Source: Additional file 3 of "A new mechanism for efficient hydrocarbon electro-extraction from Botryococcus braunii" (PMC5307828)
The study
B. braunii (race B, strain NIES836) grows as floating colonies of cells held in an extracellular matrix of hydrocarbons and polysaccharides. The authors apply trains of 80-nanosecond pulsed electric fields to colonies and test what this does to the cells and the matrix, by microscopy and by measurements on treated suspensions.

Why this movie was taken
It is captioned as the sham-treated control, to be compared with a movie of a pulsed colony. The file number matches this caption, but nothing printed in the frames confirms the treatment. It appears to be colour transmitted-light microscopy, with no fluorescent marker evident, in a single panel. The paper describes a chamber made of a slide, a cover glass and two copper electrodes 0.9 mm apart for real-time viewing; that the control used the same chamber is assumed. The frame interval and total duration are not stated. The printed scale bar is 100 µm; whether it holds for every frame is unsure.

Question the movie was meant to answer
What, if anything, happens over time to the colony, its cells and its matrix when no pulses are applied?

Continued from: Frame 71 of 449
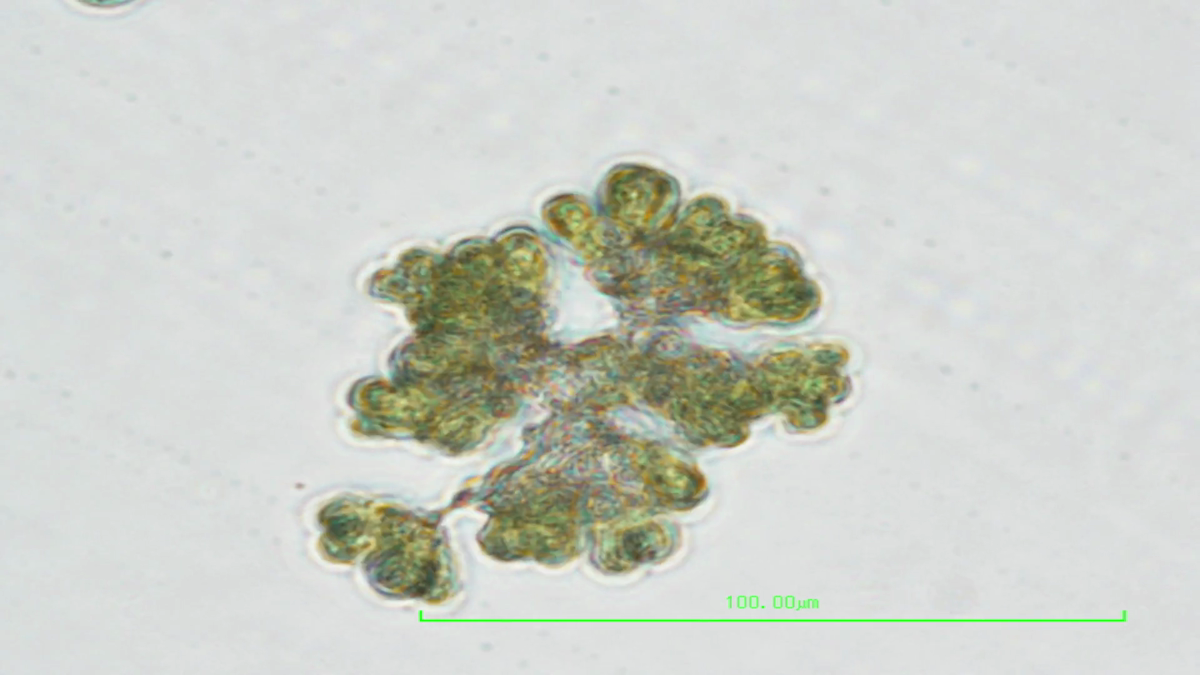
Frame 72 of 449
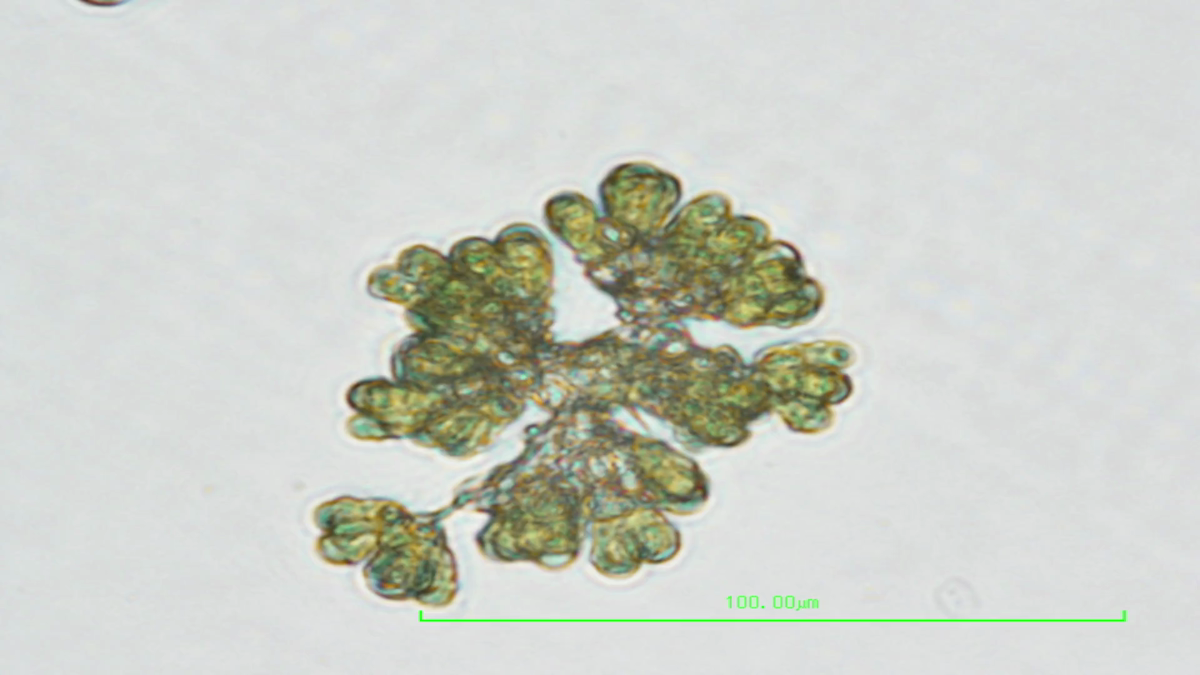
The colony is again essentially unchanged. The focal plane has moved back into its cells and matrix, which confirms that frame 71's fading was optical and not oil loss. The lobes and tethered cluster stay within about 1 µm of their places (if the scale bar holds), while the dull ring in the right-hand lobe regains its bright centre and similar spots reappear in the uppermost lobe and near the centre. The fine specks fade from the medium, and a faint oval body is visible again, probably because of focus too.

The sharper view shows how the colony is built. Pigmented, pear-shaped cells fan out at the rim with their narrow ends inward, and the pale necks and centre form a mesh of small outlined compartments. These are probably matrix cups and old wall layers left by earlier divisions, some perhaps holding hydrocarbon. The strand to the tethered cluster continues from the lower lobe's matrix edge, strengthening the case for a real link. Cell outlines and pigment look intact.

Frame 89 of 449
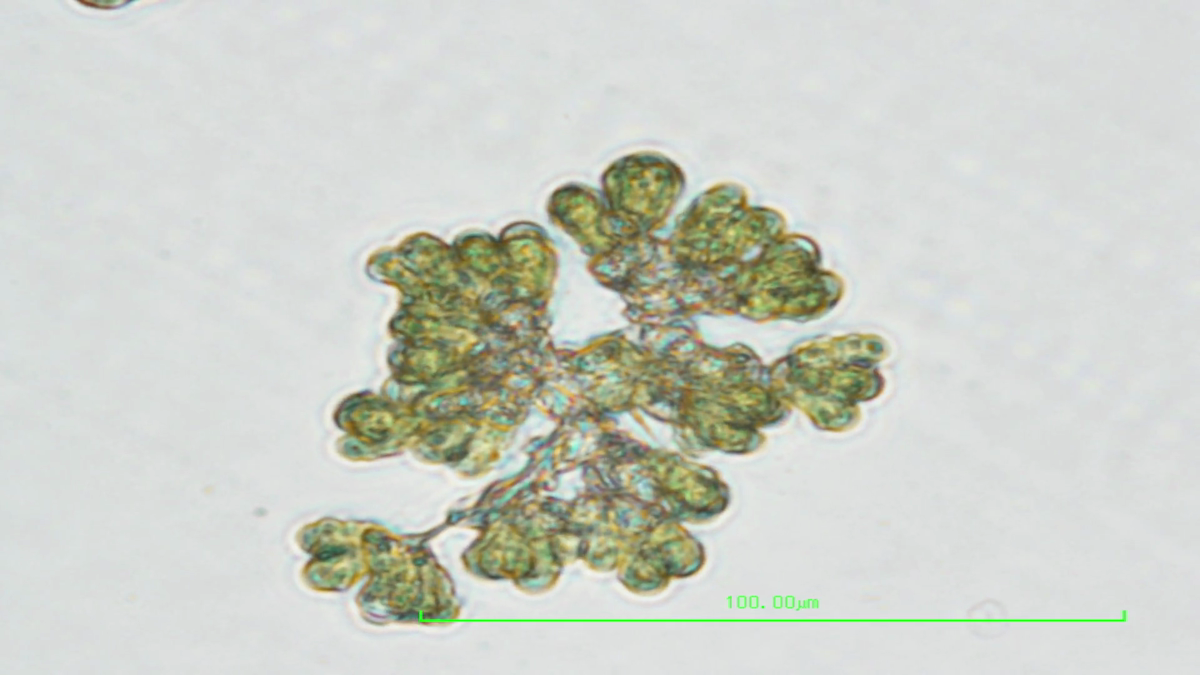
The colony is spreading faster and almost equally in all directions, which points to flattening, with its matrix joints yielding but not breaking. The right-hand tip moves outward about 5 µm, the tethered cluster 3-4 µm the opposite way and the uppermost cells 1-2 µm away from the centre (if the scale bar holds). Cluster spacing grows by 8-9% along both axes, which neither a rigid roll nor a tilt would do.

The dark, stacked cells of the lower lobe gradually spread side by side and fill its notch, while clear space appears in the matrix above them. The necks look paler where overlap decreases, and individual cells show little enlargement, so rearrangement explains the spread better than swelling. The strand lengthens without parting.

Two small bodies in the medium drift steadily apart, which might reflect fluid squeezed outward by a settling cover glass; settling of the colony itself is an alternative. Pigment stays within cells and no oil visibly escapes, so an unpulsed colony can spread without obvious damage.

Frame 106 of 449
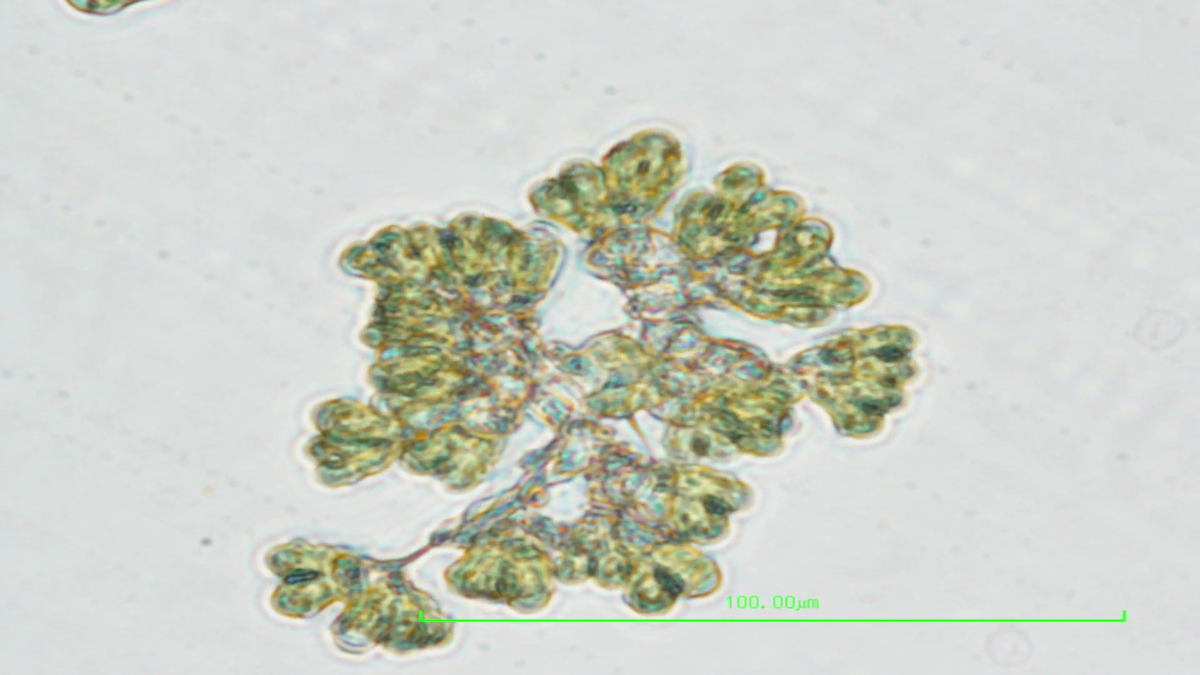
The colony is being spread nearly evenly in all directions, which makes flattening between the glass surfaces the best explanation so far. The right-hand tip moves out about 5 µm, the left-hand lobes about 4 µm, the uppermost cells about 3 µm and the tethered cluster 5-6 µm (if the scale bar holds), while the centre stays nearly still. The field-edge body hardly moves, so this is not a zoom. Small bodies on either side also drift outward, as squeezed fluid would carry them, supporting frame 89's suggestion.

The clusters themselves now widen. At the lower left-hand tip, rounded profiles gradually become a fan of elongated cells, and a clear gap opens within the upper right lobe. Cells swinging from end-on to side-on explains much of this; mild flattening or swelling of individual cells cannot be excluded.

The strand stretches from roughly 7 to 10 µm without breaking, showing the matrix is compliant. Paler cells and darker clefts probably reflect less overlap plus focus, not pigment loss. Scattered specks reappear with the focal shift, with no visible oil release.

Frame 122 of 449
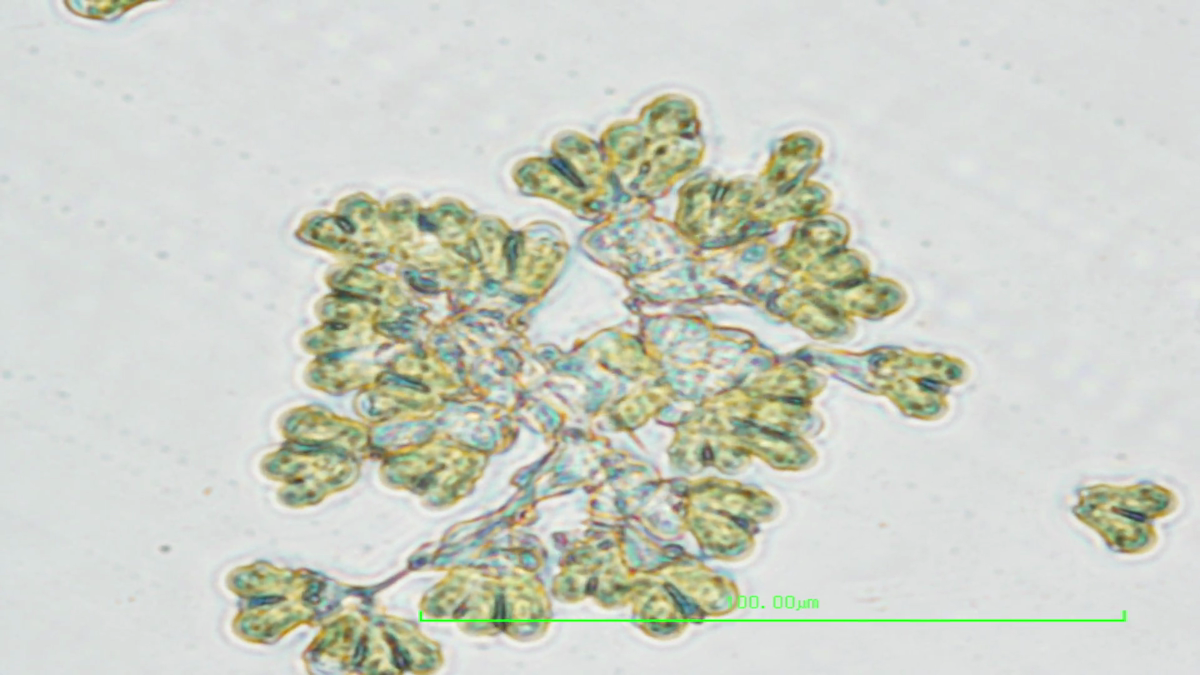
The colony now loses a piece: the lower half of the outer right-hand cluster tears away, showing that its matrix can fail without a pulse. The cluster first stretches and splits, with a pale matrix wedge widening at its base and a cleft deepening between its two halves. By frame 110 a group of about four or five cells is free beside its parent, roughly 10 µm from where it was attached, and in the next frame it travels about 16 µm further (if the scale bar holds). It then slows smoothly, from about 3 to 2 to 1 µm per frame, and is almost at rest by frame 120. That fits a brief elastic release or burst of squeezed fluid, damped by the medium or by contact with the glass.

The remaining half stays attached by a pale tapered neck, matrix already being drawn out before the tear. The other lobes keep spreading by about 4-6 µm, and the left-hand cells separate into fans, consistent with continued flattening. The lower-left strand still holds.

Frame 89's "without obvious damage" no longer holds for the matrix. Pigment stays within the cells, with no recognisable oil release, so detachment in a pulsed colony need not be electrical.

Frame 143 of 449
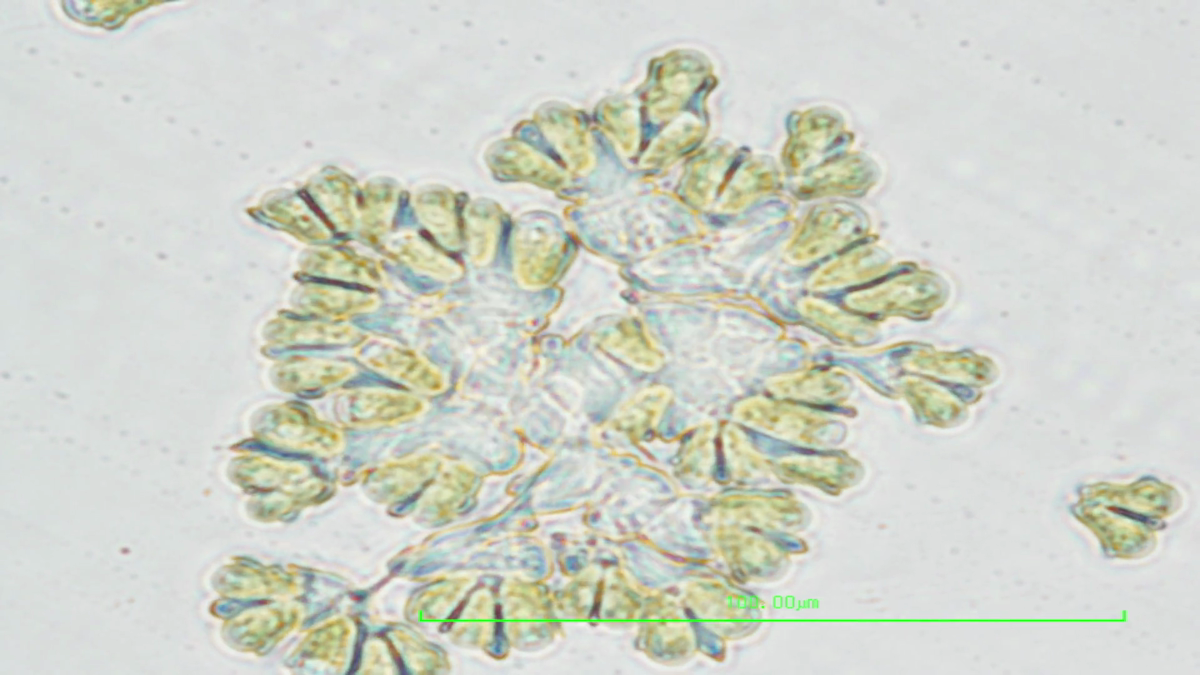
The colony is now being pressed close to a single layer, and compression is probably reaching the cells and matrix themselves. The uppermost cells and left-hand tip move outward about 6-7 µm (if the scale bar holds), and pear-shaped cells that overlapped now lie side by side, with wedges of matrix exposed between them. The central matrix broadens into smooth sheets that narrow the medium-filled gap between the upper and left-hand lobes, as squeezed soft material would; lobes merely swinging apart would widen it. Its final loss of graininess may be partly focal.

The torn-off group stays almost in place yet looks about 1-2 µm broader, and many cells look wider and paler. Flattening, with a shorter light path through the chloroplast, explains both without pigment loss, although swelling, reorientation or focus could contribute. Spreading is gradual, then quickens late, especially in the upper right cells.

Nothing else detaches: the right-hand neck and lower-left strand hold, the latter no longer clearly lengthening. No oil release is recognisable, so the surviving matrix tolerates considerable spreading.

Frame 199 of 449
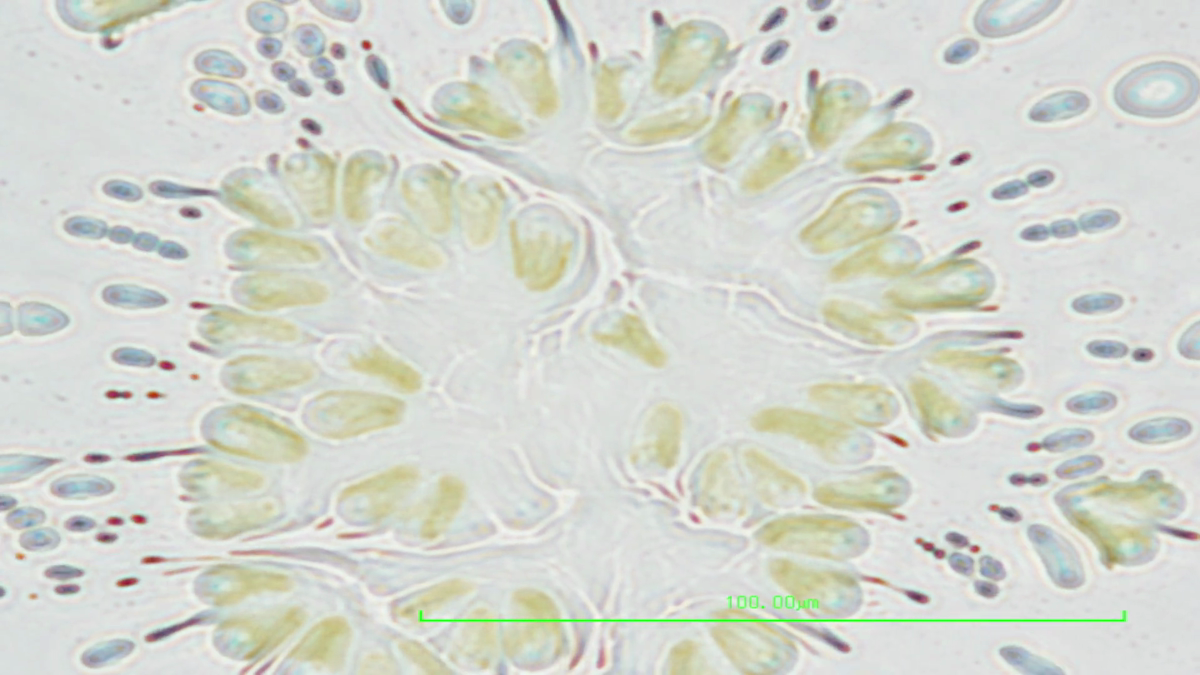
The colony now expels what is almost certainly its extracellular hydrocarbon, squeezed from the matrix as the clusters flatten. Dark tongues first bulge from clefts between rim cells, lengthen outward and pinch into droplets; some break into bead chains, as surface tension does to a liquid thread in water. Release accelerates, then slows late as spreading nearly stops, though a few tongues still feed droplets. Even the torn-off group extrudes a thread, so its matrix also held oil.

The dark wedges between cells at frame 143 were therefore probably oil-filled channels, not just exposed matrix. The central matrix becomes smooth and pale, and lobes meet along narrow seams, fitting drainage and compression. Pigment stays inside the cells, which look paler, probably because they are thinner; the droplets contain no recognisable chloroplast, arguing against cell bursting as the main source. Viability remains unknown.

Compression, perhaps from evaporation lowering the cover glass, explains this best. If the sham label is right, oil release needs no pulse.

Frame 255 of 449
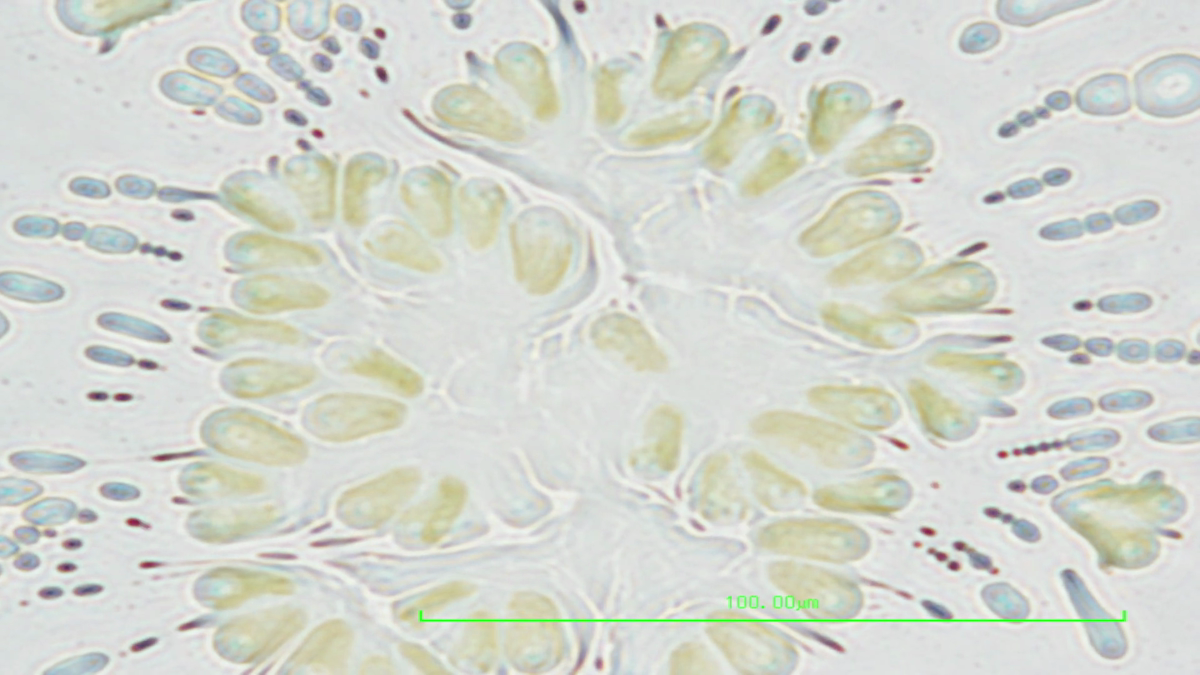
The colony has nearly stopped spreading, yet its matrix keeps dripping oil, so frame 199's late slowing did not mean the supply was spent. Most rim cells stay within about 1 µm of their places (if the scale bar holds), while some clefts work as reusable nozzles: a tongue swells between two left-hand cells, pinches off as a droplet, and a smaller tongue then appears at the same opening. Residual compression or relaxation of the squeezed matrix could drive oil along these channels. Droplets still move outward, some by about 7 µm; some beads merge, while others stay pressed together, perhaps because a surface film delays fusion.

Cells meanwhile begin losing their organised pigment pattern one at a time. The upper central cell broadens from angular to oval near frame 229, a left-hand rim cell's dense band evens out, and some cells of the uppermost and right-hand lobes follow, so the change already involves both centre and rim. In the central and left-hand rim cells light absorption falls, while an unchanged uppermost cell holds steady, so neither focus nor lighting explains it. Even spreading of the same pigment should not lower absorption, so thinning, pigment loss or weaker scattering probably contributes. No pigment visibly escapes.

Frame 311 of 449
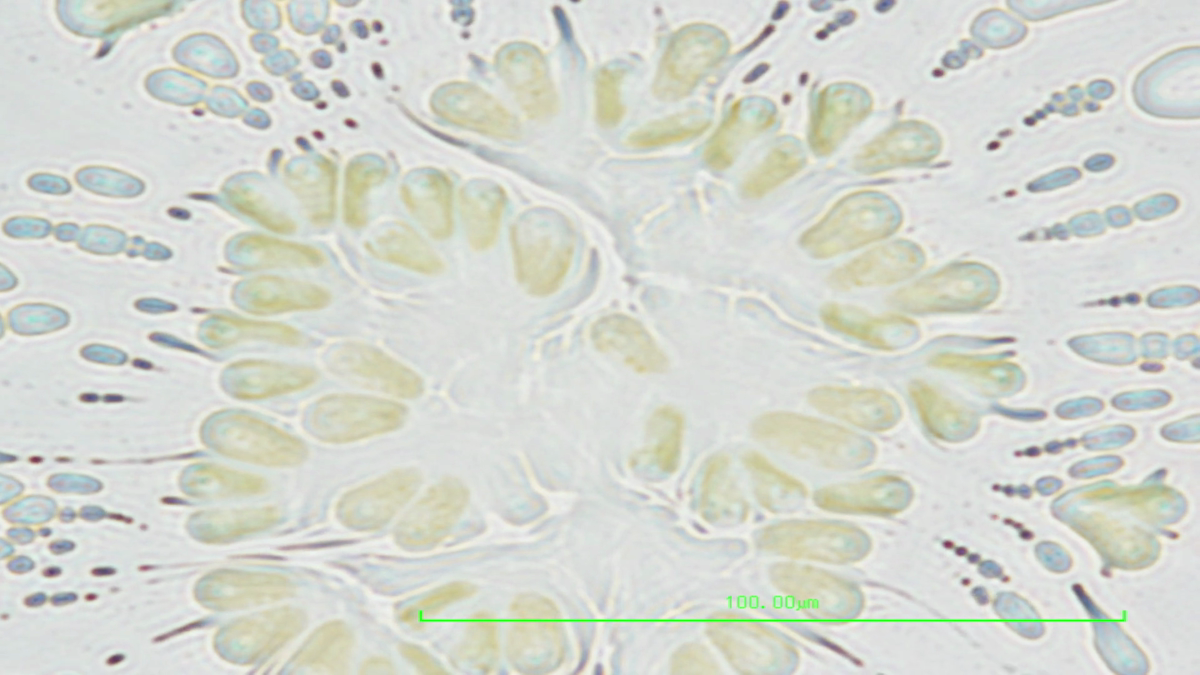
The matrix keeps draining oil while its cells stay almost still (rim cells mostly within about 0.5 µm, if the scale bar holds), so residual pressure, matrix relaxation or capillarity seems enough to drive flow without further obvious spreading. The clefts behave as separate outlets. One between left-hand cells swells a tongue, releases a drop that merges with the one ahead, then begins another tongue; its neighbour thins to a long, persistent thread shedding small beads, probably fed through a narrower opening. A tongue at the right-hand neck is still lengthening. One elongated drop sits nearly still, then abruptly shifts about 8 µm outward and rounds up, as if released from the glass.

More cells lose their organised pigment, each at its own time. In two inner cells angular, concentrated pigment spreads until it fills each oval outline, the lower cell first. An uppermost cell, cells of the upper right lobe and a lower-left cell also change from dense bands to an even, paler fill, while close neighbours keep theirs. Chloroplast or protoplast disruption under compression is possible, as is local flattening. No pigment visibly leaks, but viability is more doubtful.

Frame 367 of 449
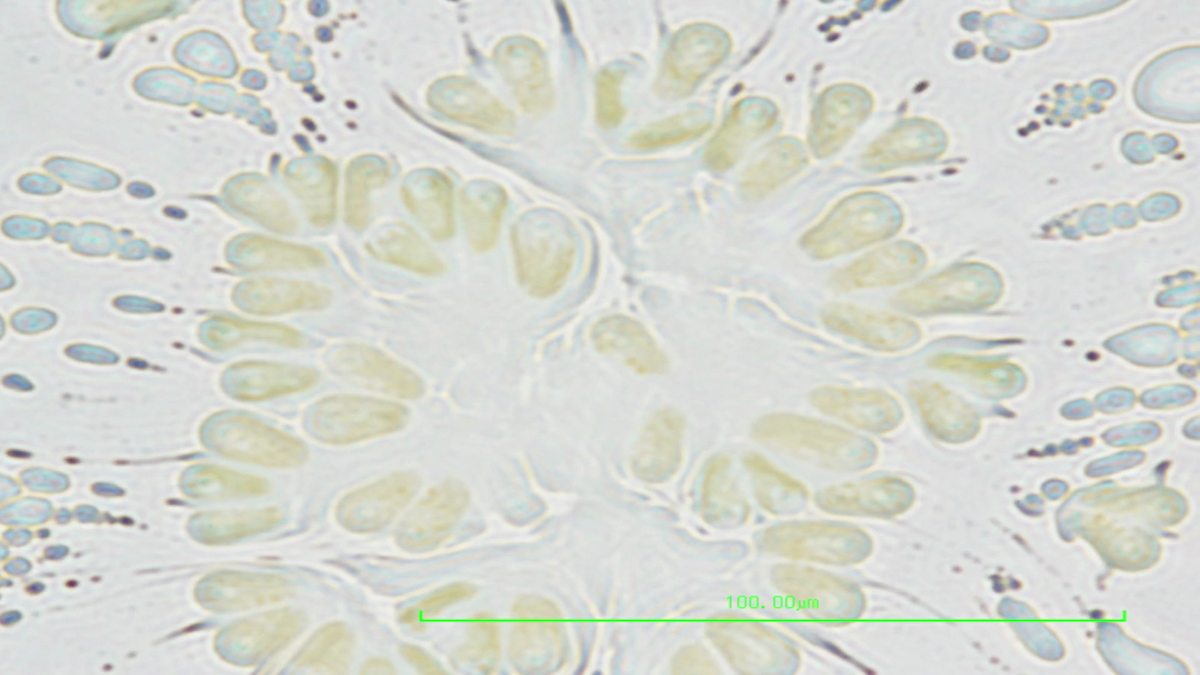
Pigment loss from organised chloroplast patterns continues across the colony in this interval, with about a dozen cells changing, while the matrix goes on releasing oil. In the lower of the two central cells, an angular, notched pigment mass fills an oval outline late in the interval. A right-hand rim cell gives up its dense band and clear dome earlier, near frame 315, a cell at the right-hand neck does the same at about that time, and several cells of the upper left-hand cluster and the upper right lobe follow. Absorption across a changing cell falls by roughly 10-20% within a few frames, while neighbours that keep their pattern stay level; with little visible enlargement, this points to chloroplast or protoplast collapse, thinning or loss of scattering structure more than simple swelling. Sustained compression may be injuring cells; light or oxygen stress is also possible. No pigment visibly escapes.

Left-hand clefts still form, release and re-form tongues. The right-hand neck's long tongue pinches off as a drop, leaving a stub, so its shortening is release and not depletion; the lower-left channel does lose its dark filling, suggesting local drainage. One elongated drop lingers, then probably jumps about 13 µm outward (if the scale bar holds) and rounds up. Rim cells stay nearly still.

